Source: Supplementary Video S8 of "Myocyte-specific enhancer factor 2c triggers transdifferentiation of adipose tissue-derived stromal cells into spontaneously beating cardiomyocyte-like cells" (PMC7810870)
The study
The authors isolate the stromal vascular fraction (a mixed cell population) from the inguinal subcutaneous fat of adult C57BL/6J mice, grow it as a primary culture on uncoated plastic in a minimal medium without added inducing factors, and ask whether any cells take on heart-muscle-like properties.

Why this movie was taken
It is part of the basic description of the cultures, and pairs with a phase-contrast movie of the same cells. The cells are unmodified and loaded with the calcium dye Fluo-8 AM (green, brighter when intracellular calcium rises). If this is S8, the culture is on day 14 and the field holds round cells and elongated, tube-like cells. Single panel, widefield fluorescence, no drug mentioned. The methods give 15 frames per second for recording; the file has 40 frames and no printed clock or scale bar.

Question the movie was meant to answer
Does intracellular calcium change over time in these cells, and if so, in which cells and how do they compare?

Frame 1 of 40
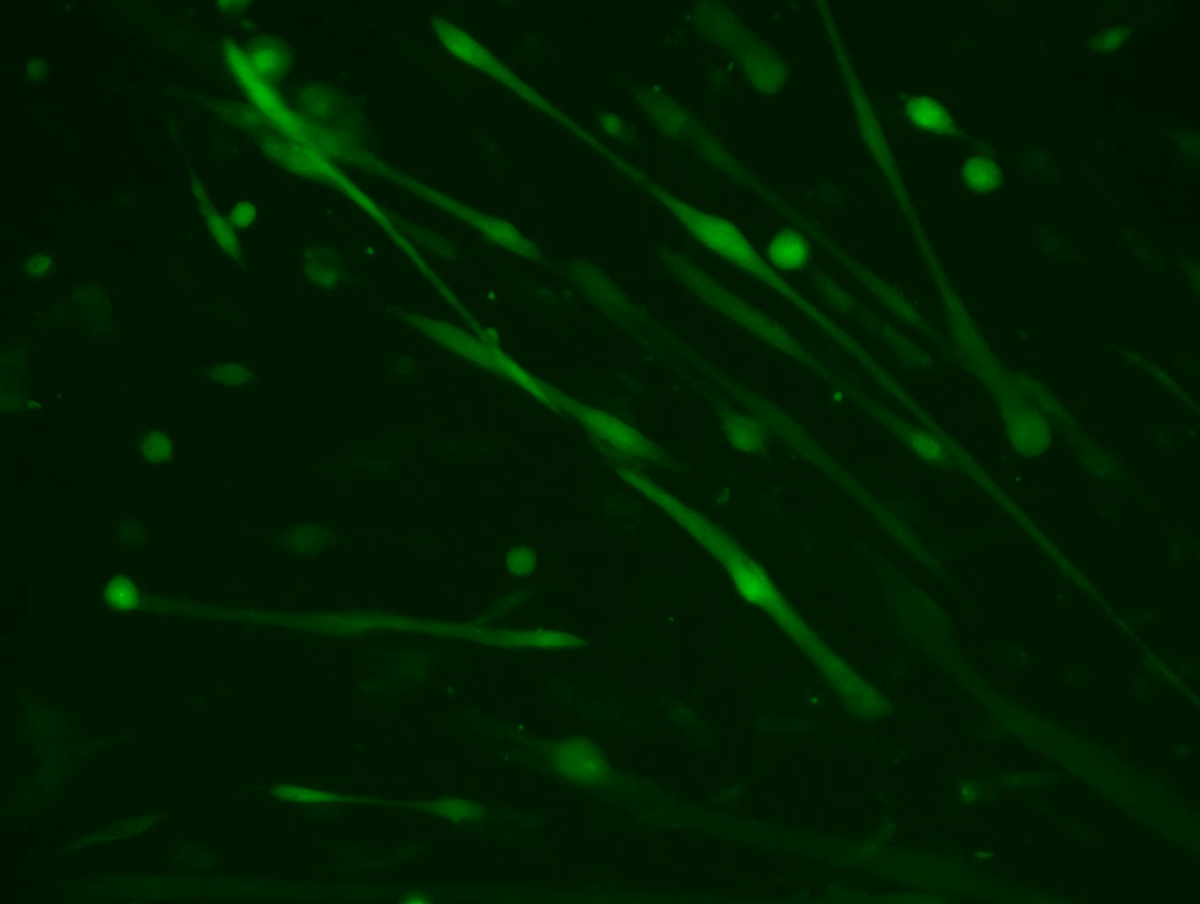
Adult mouse fat has given rise here to a mixed culture of stromal vascular cells: round cells lie singly or against long, thin, tube-like cells, many of them running roughly parallel, as muscle-like cells often do. In muscle cells generally, depolarisation opens L-type calcium channels or is sensed by them, ryanodine receptors release calcium from the sarcoplasmic reticulum, the calcium drives contraction, and SERCA and the sodium-calcium exchanger clear it. Heart-like cells can repeat this cycle spontaneously. Fluo-8 will show whether any of these cells does so, and whether neighbours fire together, which would suggest electrical coupling, or independently.

At this instant the dye reports very unequal signal: several round cells and the swollen bodies of slender tubes are bright, while some of the broadest tubes are faint. That is not yet a ranking of calcium. Fluo-8 is a single-wavelength dye, so thick cell bodies, which probably hold the nucleus, look brighter than thin processes, and dye loading and focus also differ. The dim tubes could be at rest with low cytosolic calcium, or poorly loaded. No tube shows a sharp calcium front along its length. Only a change within the same cell over time can separate resting from active cells.

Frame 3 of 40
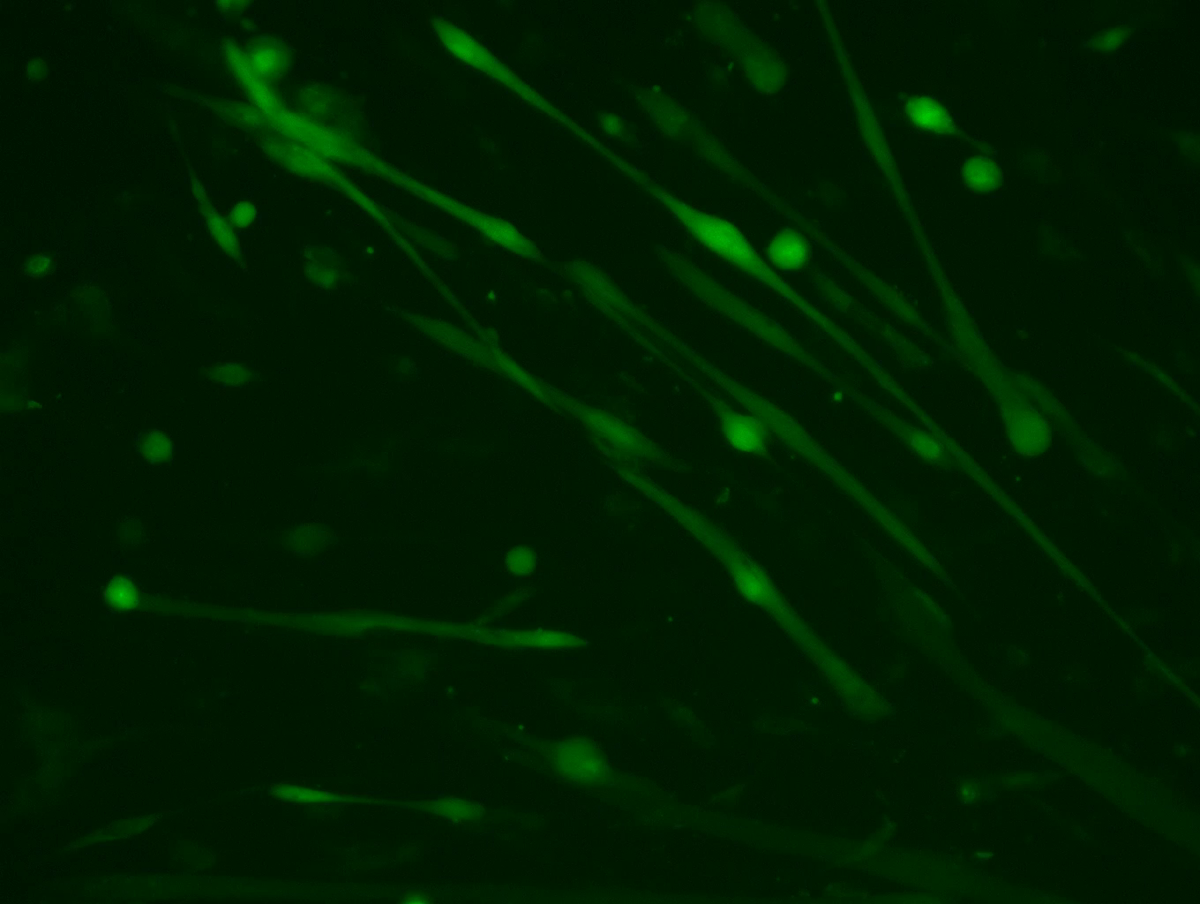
Calcium is rising in some cells while it falls in others, so these cells fire transients, and out of step. A faint tube mid-culture, the slender, bulb-ended cell beside it and a long thin cell nearby brighten first; the tube running out of the crowded cluster dips, then follows one frame later. A rounded cell with a short tail also gains about a fifth of its signal in the first frame and then partly falls back, so activity is not confined to tubes. Meanwhile the long thin cell crossing that cluster and the spindle-shaped cells in line beyond it fade. Opposite changes rule out bleaching or lamp drift, and the other round cells hold steady.

Each rising tube brightens along its length with no visible front, which suits a membrane depolarisation triggering release throughout, though the frame rate could miss a fast wave. The slower fading probably reflects SERCA and sodium-calcium exchange clearing calcium. The paired rise of the bulb-ended cell and its neighbour could mean coupling or chance.

This corrects the first note: that faint tube was loaded but resting, and some bright cells were already mid-transient.

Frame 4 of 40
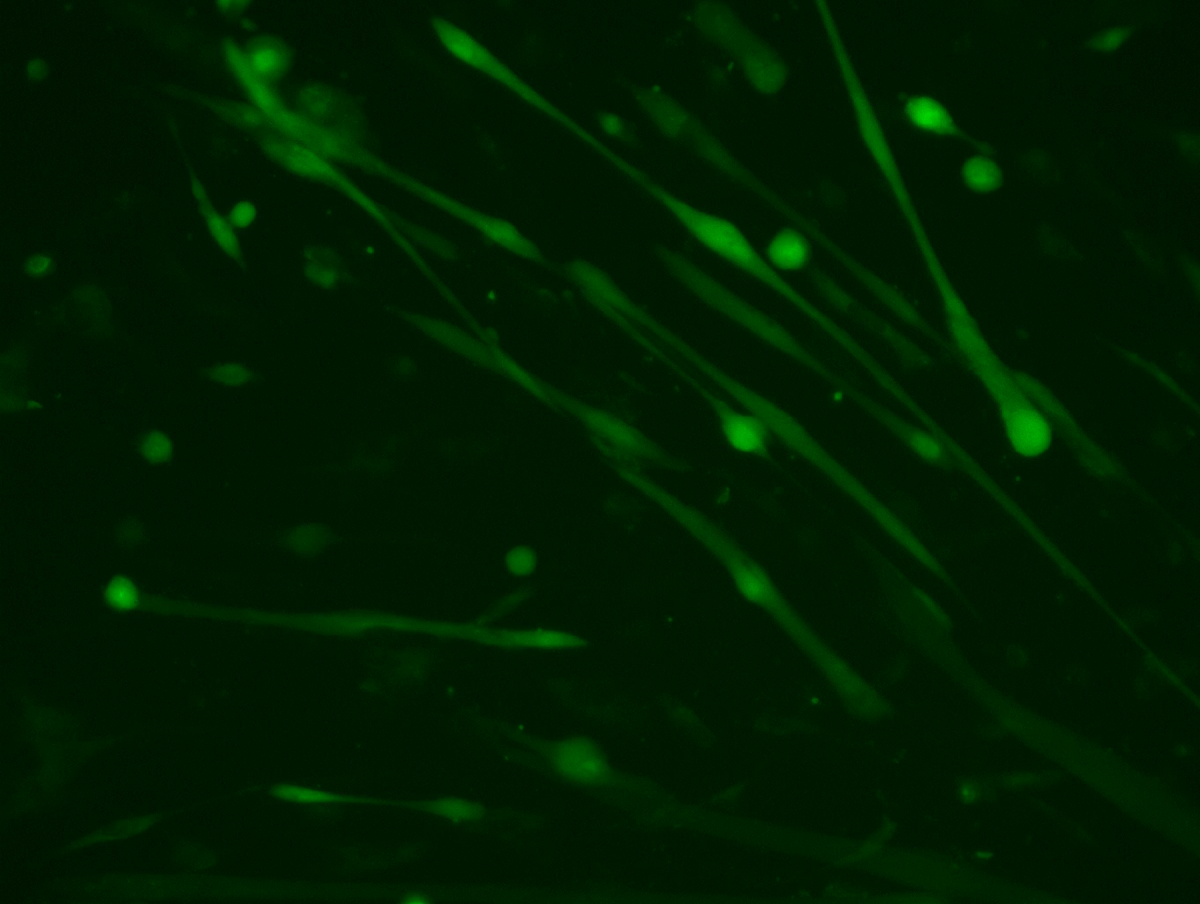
A new cell has fired: the long tube ending in a round bulb goes from resting to strongly raised calcium within a single frame interval, about 70 ms if the file keeps the 15 frames per second of the recording. Its thin shaft, wide body and bulb brighten together with no visible front, which again suits an action potential triggering release along the whole cell. Because the bulb rises with the shaft, it is either part of this cell or tightly coupled to it, whereas most free round cells nearby stay steady.

The tailed, rounded cell beside the shaft is the exception: its calcium rises again in this frame, by about a seventh. Its earlier rise came without the bulb-ended tube, so this match may be coincidence.

The slender cell lying against the bulb also brightens, out to its thin far tip, beyond where glare from the bulb should reach. Gap-junction coupling could explain that, but one shared event does not prove it. Other parallel tubes close by do not join, so any coupling is local.

The tube in the crowded cluster is already dimming, so its calcium has passed its peak and is probably being cleared.

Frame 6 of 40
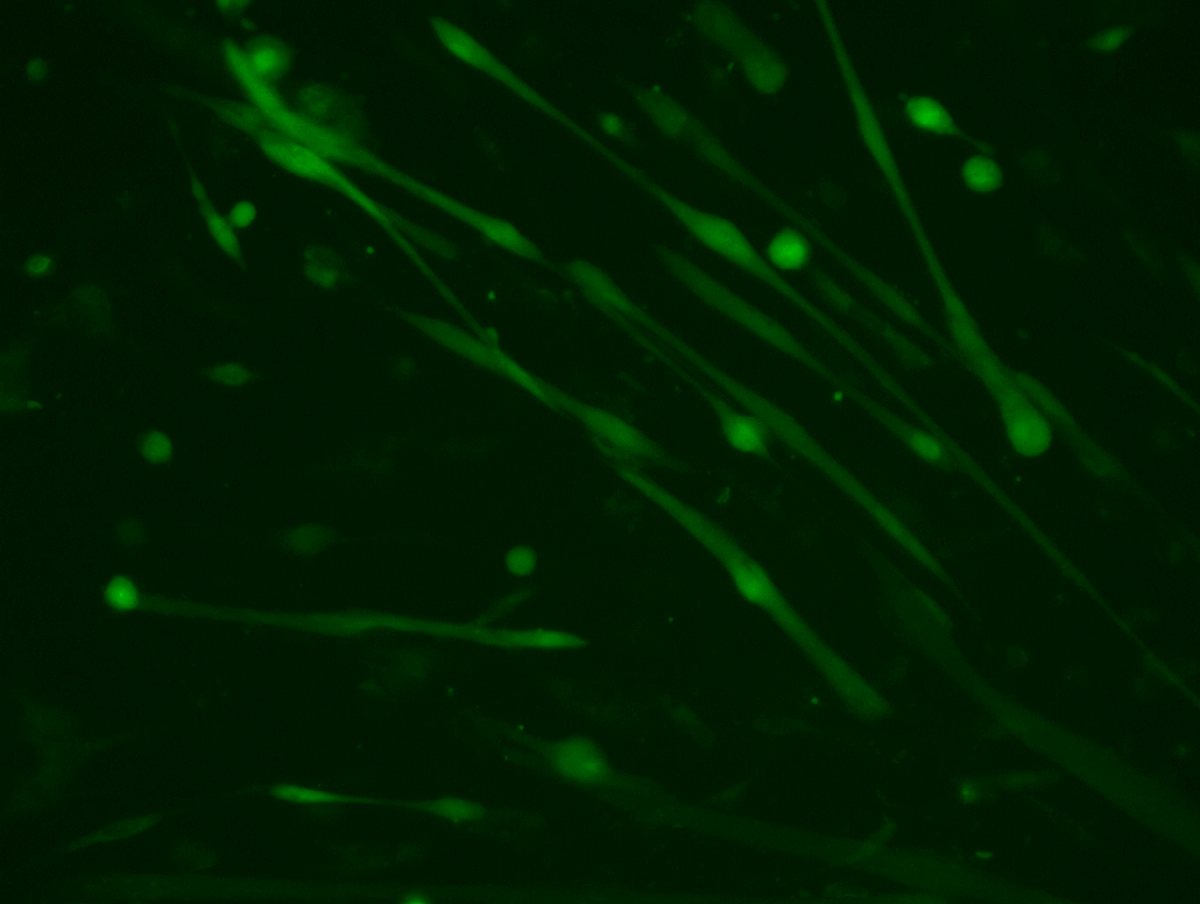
The same group of cells that faded together at the start now fires: the long thin cell crossing the crowded cluster, the spindle-shaped cells in line beyond it and the wide tube at the end of that chain keep dimming for one frame, then brighten together within the next. With no stimulus described, this suggests spontaneous, pacemaker-like firing. A joint decay and now a joint onset in cells touching end to end favour electrical coupling, probably through gap junctions, although one long branching or overlapping cell could look the same.

Two neighbours in the cluster fire in the same frame: the tube running out of it, three frames after its last rise, and a plump spindle-shaped cell lying under the crossing cell, which had been quiet. The chain may therefore share a trigger with them, but one match could be chance.

Meanwhile the bulb-ended long tube loses calcium gradually, the slim bulb-ended cell mid-culture climbs for one more frame before dropping, and the tailed, rounded cell dims. Onset takes about one frame and decay several, as expected if release is abrupt and SERCA and sodium-calcium exchange then clear the cytosol. Other round cells stay steady, so the culture holds several rhythms, not one synchronous beat.

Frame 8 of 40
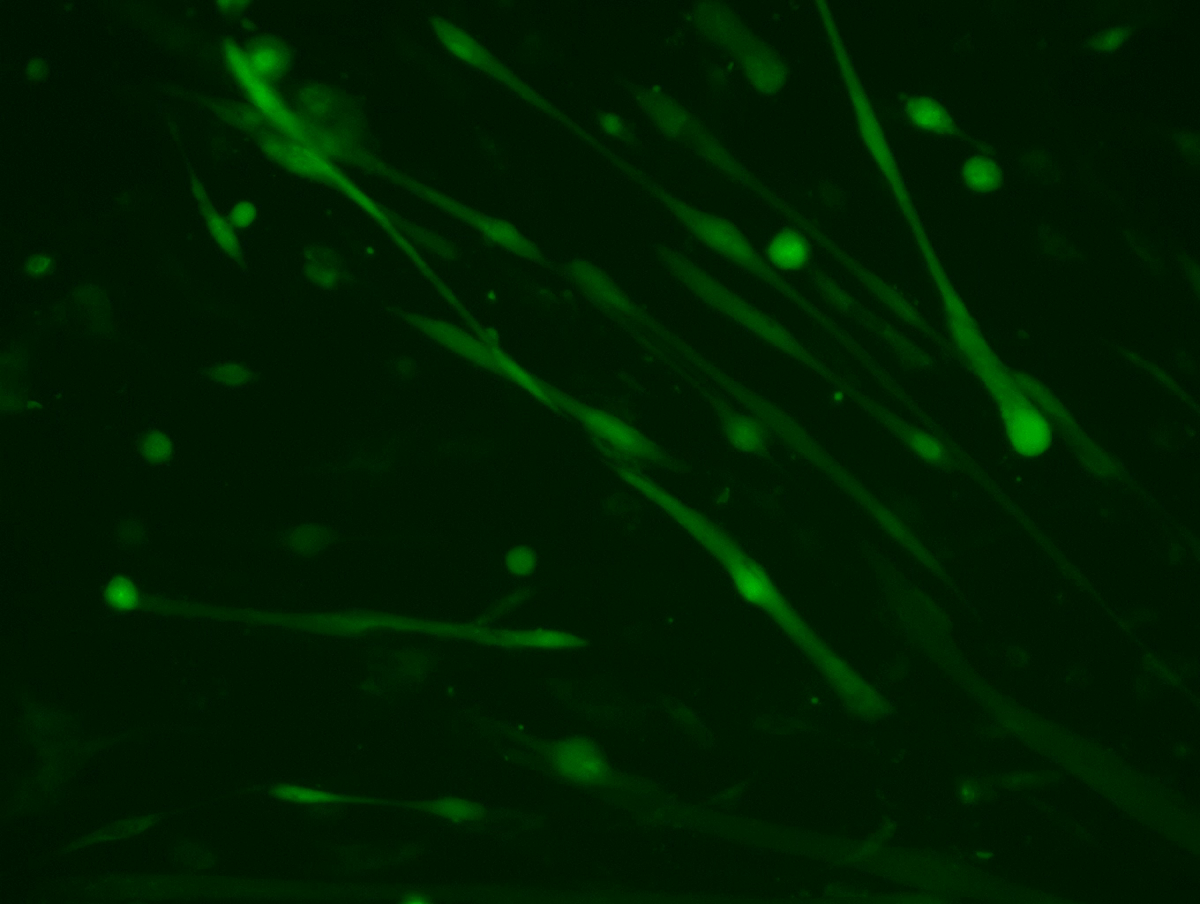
The bulb-ended long tube fires again after losing calcium for one more frame, with shaft, wide body and bulb rising together. It last fired four frames ago, so if the file keeps 15 frames per second the interval is about 270 ms, or nearly four beats per second. The slender cell against the bulb dims and recovers with it, a second shared event that favours local coupling, though glare from the bulb adds some signal.

The chain running from the crowded cluster climbs further for one frame before starting to fade, so its onset spans about two frames, slightly longer than I noted. It peaks just before the bulb-ended tube fires, so the two still run out of phase.

The slim mid-culture cell and its broad neighbour keep dimming together without refiring. Their interval is already longer than the bulb-ended tube's, which suggests separate pacemakers with different rates. The tailed, rounded cell also keeps losing calcium as the bulb-ended tube fires, so it does not follow that tube. Other free round cells remain steady.

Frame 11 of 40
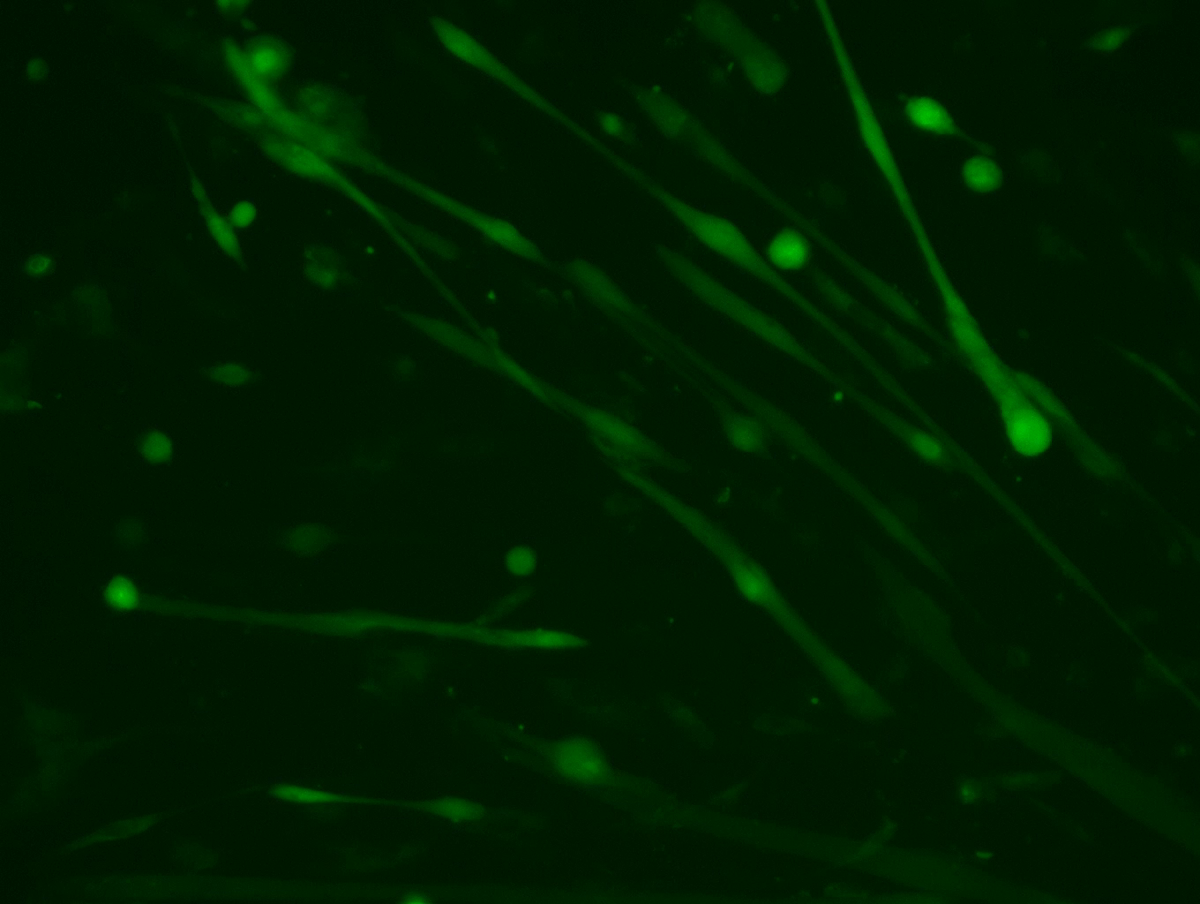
Several cells fire from their own rhythms while the coupled chain relaxes. The long thin cell next to the slim mid-culture cell had been losing calcium; now its body and far tail brighten together within one frame. It dims slightly and is up again two frames later, so its release may be repeating fast or in two steps, which this frame rate can barely resolve.

The tube running out of the crowded cluster fires one frame after the thin cell's first rise and is already fading. It last rose four frames ago and three frames before that, so it cycles at roughly four per second if the file keeps 15 frames per second. The bulb-ended tube also rises again along its whole length, only two frames after its last firing and before it had cleared. The tailed, rounded cell gains calcium in the same frame and climbs further in the next, by nearly half in all.

The chain meanwhile fades throughout, spindles and wide tube together, as expected if SERCA and exchanger are clearing calcium. Its thin crossing cell overlaps the cluster tube yet falls as that tube rises, so contact or overlap alone does not couple these cells. The slim mid-culture cell and its broad neighbour still have not refired, and the other round cells stay steady.

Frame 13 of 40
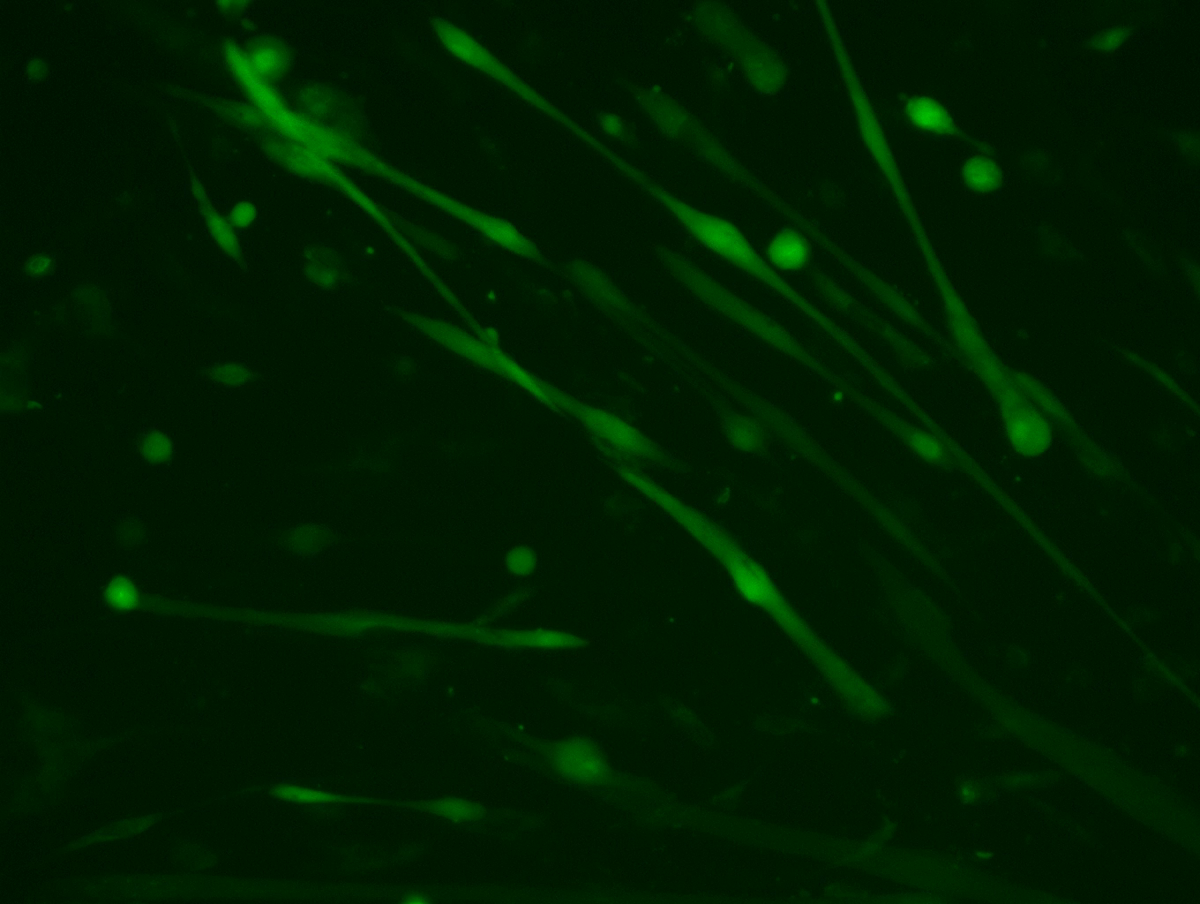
The coupled chain fires a second time: after its calcium falls for one more frame, the long thin crossing cell, the spindles and the wide tube at the end all brighten together. The previous joint rise was seven frames ago, about 470 ms if the file keeps 15 frames per second, so this group cycles at roughly two per second. Two joint onsets with a joint decay between them make chance agreement less likely.

The tube running out of the crowded cluster rises in the same frame, three frames after its last transient and in step with its own three- to four-frame rhythm. It also fired in the frame of the chain's previous onset, but it fired once in between without the chain. Either the tube reaches the chain through a connection that fails at times, or two independent rhythms coincided, so my argument against coupling there is weaker.

The long thin mid-culture cell climbs again before starting to fade, which supports repeated or stepped release. The bulb-ended tube loses calcium along shaft, body and bulb without refiring. The tailed, rounded cell stays raised, and the other round cells remain steady.

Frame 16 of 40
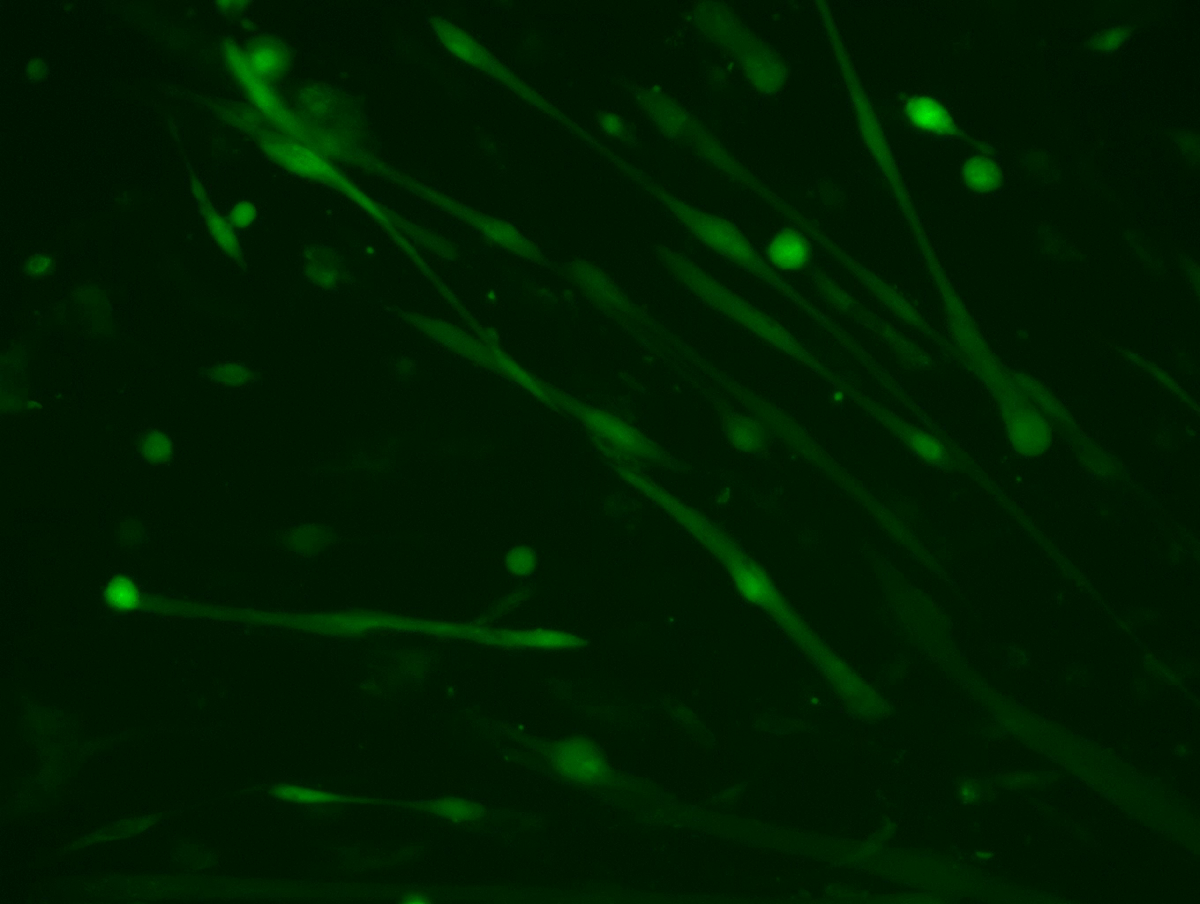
Most tubes are clearing calcium, but new transients begin elsewhere. A long tube with a rounded end, lying apart from the others and silent so far, starts to brighten along its length and most clearly in its rounded end. In the crowded cluster, the plump cell lying under the chain's thin crossing cell also fires, ten frames after its last rise. It brightens while the crossing cell above it dims, so the two are separate cells with different rhythms. The tailed, rounded cell rises one frame before them, by about a fifth. No contact between these three groups is visible, so their near-coincidence is probably chance.

The tube running out of the cluster falls fastest: much of its signal is gone one frame after its last rise, whereas the coupled chain peaks at that frame and then dims over the next two. The tube does not follow the chain's whole time course, so a shared trigger remains possible but a shared cytoplasm is unlikely. Faster decay probably reflects stronger SERCA or sodium-calcium exchange, or a smaller release from a store with only three frames to refill.

The long thin mid-culture cell loses calcium from body and tail together, and the bulb-ended tube keeps fading, its rhythm paused. The slim mid-culture cell shows no clear firing.

